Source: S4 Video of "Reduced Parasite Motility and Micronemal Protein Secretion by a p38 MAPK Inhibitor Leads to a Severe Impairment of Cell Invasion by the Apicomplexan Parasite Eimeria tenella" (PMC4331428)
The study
The authors use kinase inhibitors to ask whether MAP kinases of the host cell, or related kinases of the parasite, matter when E. tenella sporozoites (the invasive stage) enter epithelial cells. One inhibitor is SB203580, which targets p38 MAPK.

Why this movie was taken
It is part of a motility test on sporozoites alone, with no host cells. Sporozoites (Wisconsin strain, YFP-expressing) were kept for 1 h in PBS with 25 µM SB203580 at room temperature. The inhibitor was then diluted below 1 µM with culture medium containing 5% serum, and the sporozoites were incubated for 1 h at 37°C in a 24-well plate before filming. Companion movies show DMSO pre-treatment, and DMSO or SB203580 left in throughout. Single panel; the view looks like transmitted light (imaging mode not stated), with no marker described for this assay. The recording is described as 30 s; no clock or scale bar is visible.

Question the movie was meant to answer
After pre-treatment with the inhibitor and its removal, do sporozoites move, how many, and in what way?

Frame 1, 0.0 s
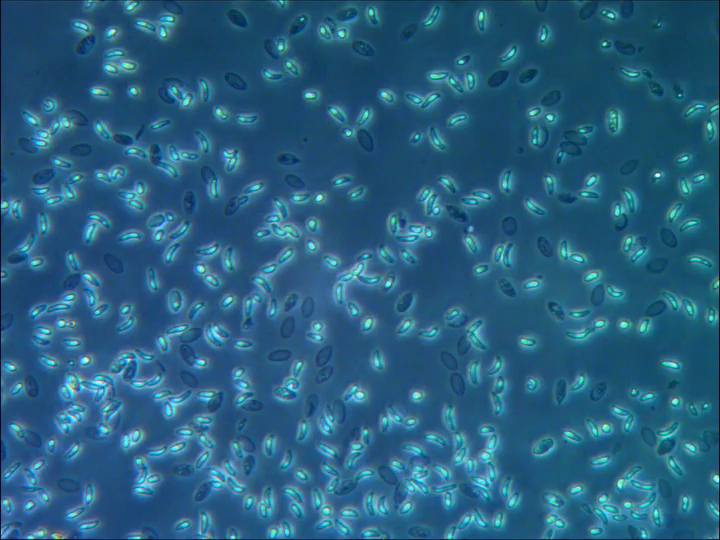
These are free *Eimeria tenella* sporozoites, the banana-shaped invasive stage, settled on the bottom of a well with no host cells to enter. Each is a polarised cell: a tapered apical end carries the secretory organelles used for invasion, and bright inclusions, most likely the protein-rich refractile bodies typical of *Eimeria*, fill much of the body. The paler or darker ovals among them are probably emptied sporocyst walls left from excystation; some are granular and may hold residue or dead parasites.

In related apicomplexans, sporozoites glide without cilia or shape-driven crawling. Micronemes release adhesins onto the surface, and an actin-myosin motor beneath the plasma membrane drives them rearward, pushing the cell forward. Calcium and kinase signalling control this secretion. The test is whether 1 h in SB203580 leaves a lasting block after dilution, or whether gliding, flexing or twirling returns.

Most sporozoites still look structurally intact, with sharp outlines, curved bodies and phase-bright contents, so the treatment has not caused widespread lysis. Shorter, rounder profiles could be parasites tilted on end or rounding up. Many lie in clusters, and orientations are mixed. A still frame cannot show who is moving, and intact shape alone does not prove viability.

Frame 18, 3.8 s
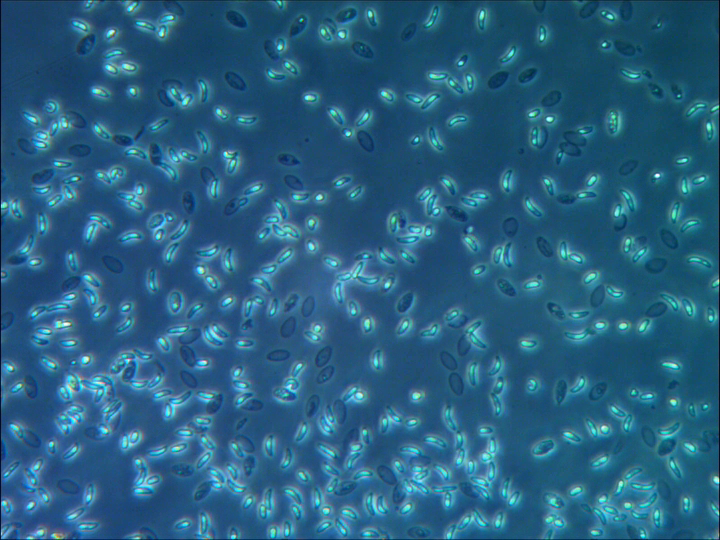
Almost no sporozoite moves productively over these four seconds. The great majority keep their positions, headings and curvature, and I see no gliding or twirling. The small shared shifts match those of the empty sporocyst walls, which have no motor, so drift explains them better than active movement.

Two parasites do change posture. In the lower-right cluster one goes from a short, bright comma to an elongated body, and in the stack near the left edge a round profile lengthens within about 2 s. Both probably lie down from a tilted position, either by weak motor activity or by passive settling.

Speeds elsewhere set the scale. *Toxoplasma* tachyzoites in a gel average about 0.6 µm per second with peaks near 2 (PMC3906025), and *Plasmodium* sporozoites reach micrometres per second (PMC12884444). A steadily gliding sporozoite should therefore have moved visibly. The bodies stay intact, which argues against sudden lysis but does not show viability.

If the inhibitor is responsible, secretion of adhesins or motor activation may still be suppressed. Gliding is often intermittent, though, so pauses, poor attachment or lost vigour remain possible, and only the DMSO companion can separate these from a drug effect.

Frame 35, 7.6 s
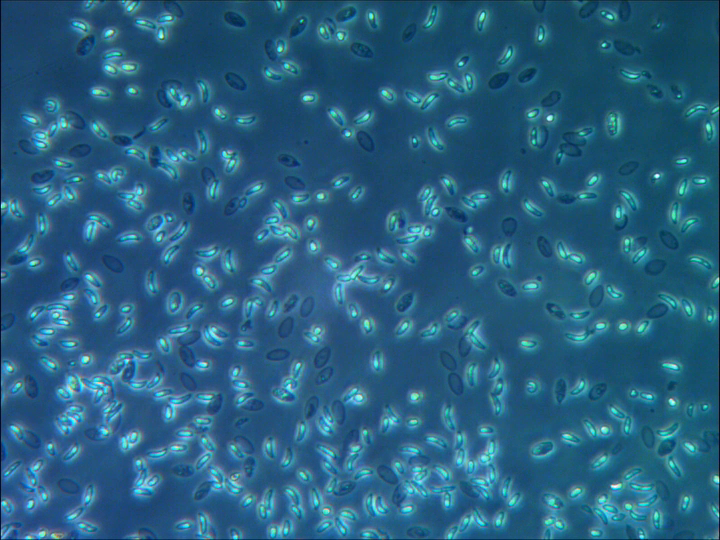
Nearly all sporozoites remain immobile, but three now change posture while their neighbours stay put. In a crowded group below the field's centre-left, one parasite first swings sideways about one end between roughly 4 and 5.5 s, then rises, so that by 6 s it shows only a small, round, dark-centred profile. In the lower-right cluster, a parasite touching its neighbour at one end swings from steep to nearly level between about 4 and 7 s, and brightens as it foreshortens. In the stack near the left edge, a round, probably upright parasite pulls apart from the elongated one beside it.

Bulk flow would have carried neighbouring cells along too, so these are individual movements. In *Toxoplasma* tachyzoites, gliding motility can hold an attached cell upright on its posterior end and twirl it (PMC3906025). A swing about a fixed end followed by rising would suit a weakly working motor, though a loosely held cell could also tip passively, and I see no full rotation.

None leaves its place, so productive gliding is still absent. If the pivots are active, the block is incomplete and those few parasites are alive.

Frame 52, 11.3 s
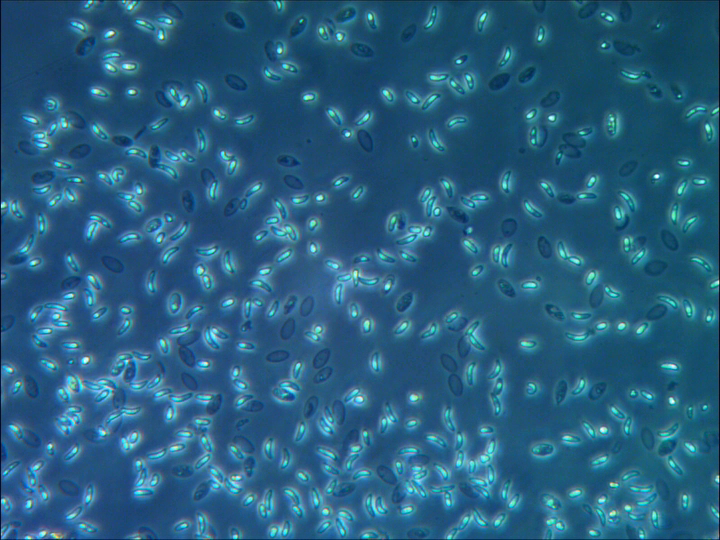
One sporozoite now travels, so forward movement has not been abolished in every cell. In the crowded lower-left group, one of two parasites lying side by side sets off at about 9.5 s, bends over its neighbour's end and slides away from the chain. By 11.3 s both its leading tip and its rear have advanced about one body length. A dark oval, probably an empty sporocyst wall touching its rear, is drawn out from the chain with it. Most neighbours stay still, so flow is unlikely. Directed movement along the long axis fits gliding, in which the motor pulls attached adhesins rearward, although a push from the clump is not excluded yet.

Other parasites only change posture. Below the field's centre-left, a tightly curled sporozoite opens into a gentle arc against a granular oval between 8.9 and 9.3 s, by unbending or by rolling over. In the central cluster, one swings across to the opposite side of its neighbours by 9.3 s, and in the lower-right cluster another tips up on end by about 10.5 s.

This is the busiest interval so far, yet the great majority of parasites remain stationary.

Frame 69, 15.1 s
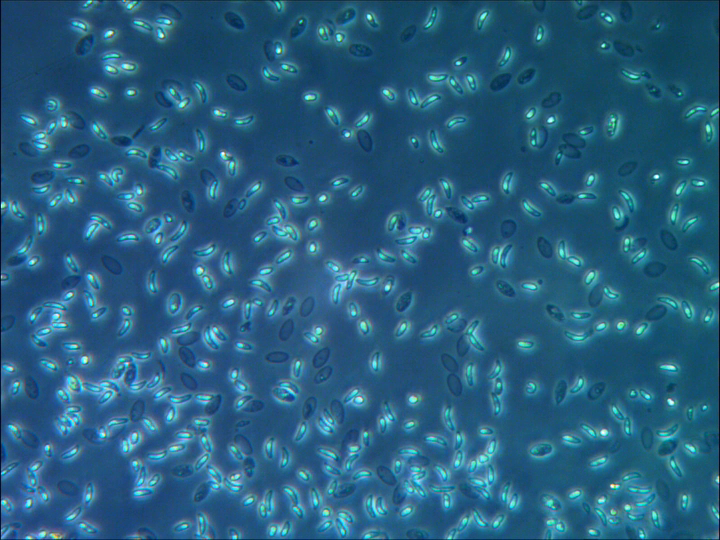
The travelling sporozoite in the lower-left group keeps going, which makes active gliding the best explanation for it. After a near-halt around 12 s, when its body swings from side to side, it advances again and by 15.1 s has gone another body length on a curved path. It has covered about two body lengths in 5.5 s, roughly 3-4 µm per second if the body is about 10 µm long, which I cannot check without a scale. A stop, a swing and a second advance are hard to get from a single passive release.

The dark oval, probably an empty sporocyst wall, moves with the parasite's rear and turns more upright. It has no motor, so the glider is probably towing it, while most parasites nearby stay put. The parasite that lay beside the glider is tugged and turned but stays behind.

In the central cluster, the bright, foreshortened parasite gradually dims and lengthens, so it is probably settling flat after its swing; weak motor activity or passive rocking would both do that.

Everywhere else sporozoites hold their positions. At least one cell can still adhere, pull and move forward after the treatment, but such cells are rare.

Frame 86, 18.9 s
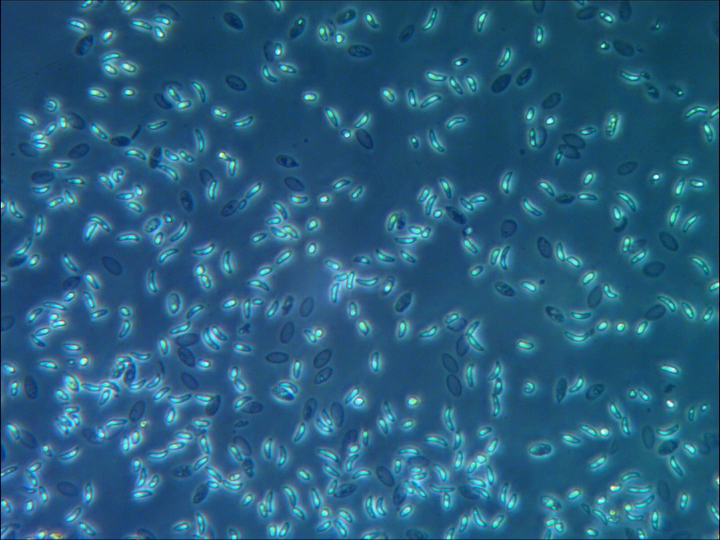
The one gliding sporozoite stops. In the lower-left crowd, the parasite that had just travelled about two body lengths turns from an elongated profile into a small bright dot between 15.1 and 15.8 s, and stays that way to 18.9 s. It has probably tipped up on end, so that we look down its long axis. Its neighbours hold their positions, which argues against flow.

The probable empty sporocyst wall that moved with this parasite comes to rest at the same time. A wall that moves only while the cell moves supports towing by the cell rather than an eddy. In *Toxoplasma*, helical gliding includes a step in which the apical end lifts off the surface (PMC3906025), so lost adhesion at one end could turn a glide into an upright pause. Sustained twirling would have kept changing the profile, and it does not.

The rest of the population remains essentially immotile. After nearly 19 s, this weakens the idea that the stillness is only a short shared pause, though lasting inhibition, a low natural rate and poor viability still look alike here.

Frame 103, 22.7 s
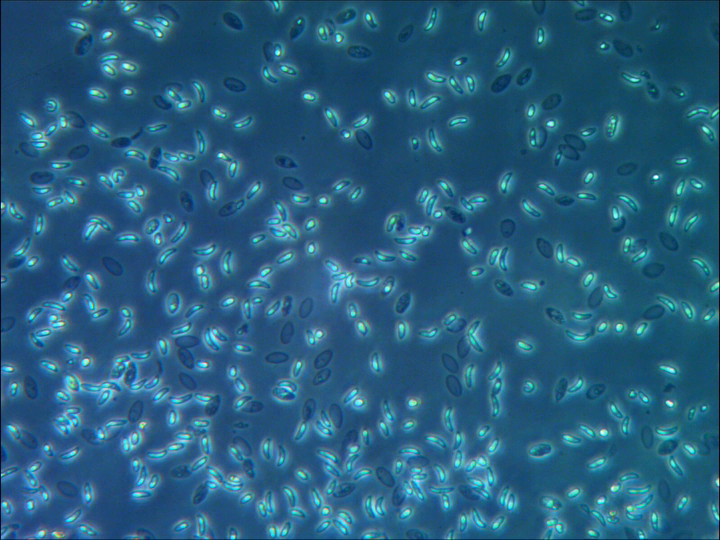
The sporozoites show no gliding or twirling in this interval, and nearly all keep their positions and headings. The main exception is in the central cluster, where one parasite that lay elongated at 18.9 s appears shorter, thicker and kinked by 22.7 s, so the group now looks like a Y. It has probably bent or tilted partly upright. Repeated changes in the same place fit a cell anchored at one end with weak, intermittent motor activity, but a loosely wedged body rocking passively would look similar, and overlap with its neighbours makes its outline uncertain.

The lower-left parasite that glided and then tipped up near 15.5 s remains a bright dot, about seven seconds later. That favours a pause on end over continuing motor-driven rotation, and its earlier travel shows that a still cell here need not be dead or permanently blocked. For the rest, adhesion and motor force are not being coupled into forward travel. Whether that reflects lasting kinase inhibition, poor viability or a low natural rate is unresolved without the DMSO comparison.

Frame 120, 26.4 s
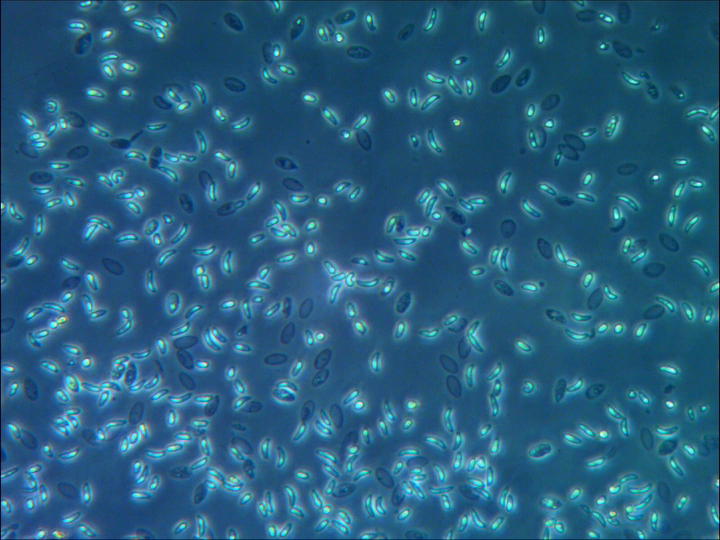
Single sporozoites still flip while the population stays put, and the clearest case is a parasite lying alone in the upper part of the field, right of centre. It lay flat at 22.7 s, shortened as one end brightened, became a compact dot by about 23.6 s and is still one at 26.4 s, so it has probably swung up on end. With no neighbour touching it, release from a clump or a push is unlikely. A brief pull by its own motor on an attached end is more plausible, although a loosely settled cell could still tip passively. It shows little further turning, so this is not sustained twirling.

The lower-left parasite that had glided and then stood on end does the reverse. From about 23 s its dot lengthens, and by 26.4 s it lies tilted or flat beside its neighbours, so its upright pause was reversible. In the stack near the left edge, an elongated parasite swings around its rounded partner to the other side between about 24 and 25.6 s.

The central Y-shaped group is unchanged, and no sporozoite glides in this interval. A few cells therefore seem to keep some motor activity without the sustained adhesion and force cycle that travel needs.

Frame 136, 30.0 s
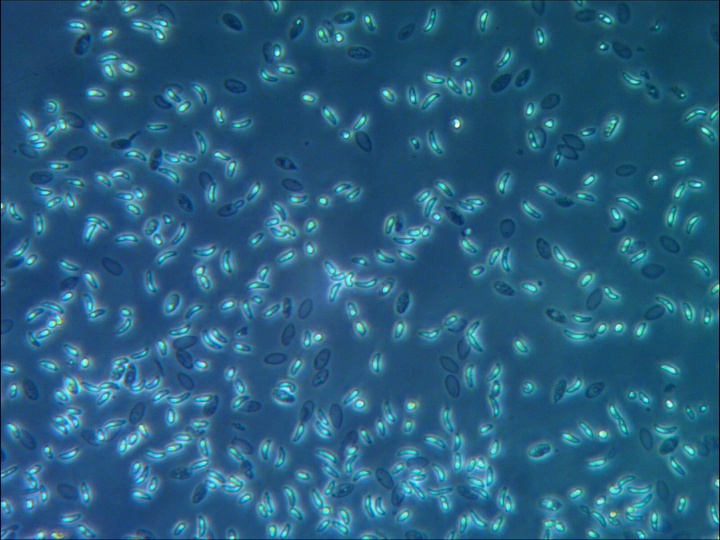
Late in the recording, one more sporozoite changes shape abruptly while no cell travels. In the left part of the field, a cell that had stayed hooked since the start opens into a gentle arc between about 28.4 and 28.7 s, then stays so. It may have unbent actively, or a naturally curved body may have rolled over. Its neighbours keep their places, so local force or a passive roll fits better than flow.

The isolated parasite that tipped up near 23.5 s does not stay a simple dot. From about 27 s it brightens and spreads into a short, comma-like profile, so it is probably tilting partly back down in a new direction. That is slow reorientation, not twirling.

Over the whole recording, most sporozoites look structurally intact and stay in place, about ten reorient or flex, and one glides about two body lengths before stopping. Motility an hour after dilution is therefore rare but not abolished, perhaps because adhesin secretion or motor activation is impaired in most cells. The DMSO pre-treatment movie is needed to tell an effect of SB203580 from poor viability or a low basal rate.

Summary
Sporozoites of *Eimeria* are polarised invasive cells. In related apicomplexans, such cells glide by secreting microneme adhesins and pulling them rearward with an actin-myosin motor, under calcium and kinase control. Here, several hundred sporozoites lay among probable empty sporocyst walls, mostly intact and phase-bright. From 0 to 3.8 s none travelled and two changed posture. Between about 4 and 7 s a few pivoted or tipped up. From about 9.5 to 15.1 s one sporozoite in the lower-left crowd moved about two body lengths along its long axis, probably towing an empty sporocyst wall. It then stood on end by 15.8 s and lay down again by about 26 s. Elsewhere a curled cell opened by 9.3 s, a central parasite swung and later kinked, an isolated cell tipped up by 23.6 s and began to tilt back after 27 s, and a hooked cell opened at 28.7 s. None twirled continuously. Weak motor activity could explain the small turns, as could passive tipping; the travel is hard to explain passively. Gross lysis does not explain the stillness of the rest, but viability is untested.

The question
Yes, but very few move. After pre-treatment and dilution, one of several hundred sporozoites probably glided, for 5.5 s with a pause, and about ten others tilted, pivoted or opened in place, a rough minimum because crowding hides some cells. The frames from 9.6 to 15.1 s show the glide best; comparing 0.0 with 30.0 s shows most cells keeping their positions. In the DMSO pre-treatment companion, with similar numbers of sporozoites, most also stayed in place, but strong local movements appeared at roughly twice as many sites (about 22 against 9) and at least one cell travelled more than a body length. So the movie answers in part: motility is rare yet not abolished, and probably lower than in the control. Much of the stillness is shared with the control, so it cannot all be credited to SB203580. One 30 s field per condition, without a viability test, cannot establish the size of a lasting drug effect.

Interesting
1. The gliding sporozoite seems to tow a sporocyst wall, which moves while the cell moves and rests when it stands up. This suggests that adhesion and motor force can work together in at least one treated cell. I am sure of the travel, fairly sure it is active. Cytochalasin D-treated and killed sporozoites, filmed alike, would show whether such travel ever occurs passively.

2. The isolated sporozoite that tipped up by 23.6 s had no neighbour to push it, and the glider also paused on end. Upright pauses may be failed glides, with one end attached. Confidence is low. High-resolution YFP imaging with surface adhesin labelling, at low density, could show which end holds.

3. Curled sporozoites may be flexed rather than damaged. One opened by 9.3 s and another, hooked from the start, at 28.7 s, each in under half a second, while at least two others stayed curled throughout. The openings are clear, but a rolling body could mimic unbending. A viability dye, side-on or 3D imaging, and counts of curled cells with and without inhibitor would separate these.

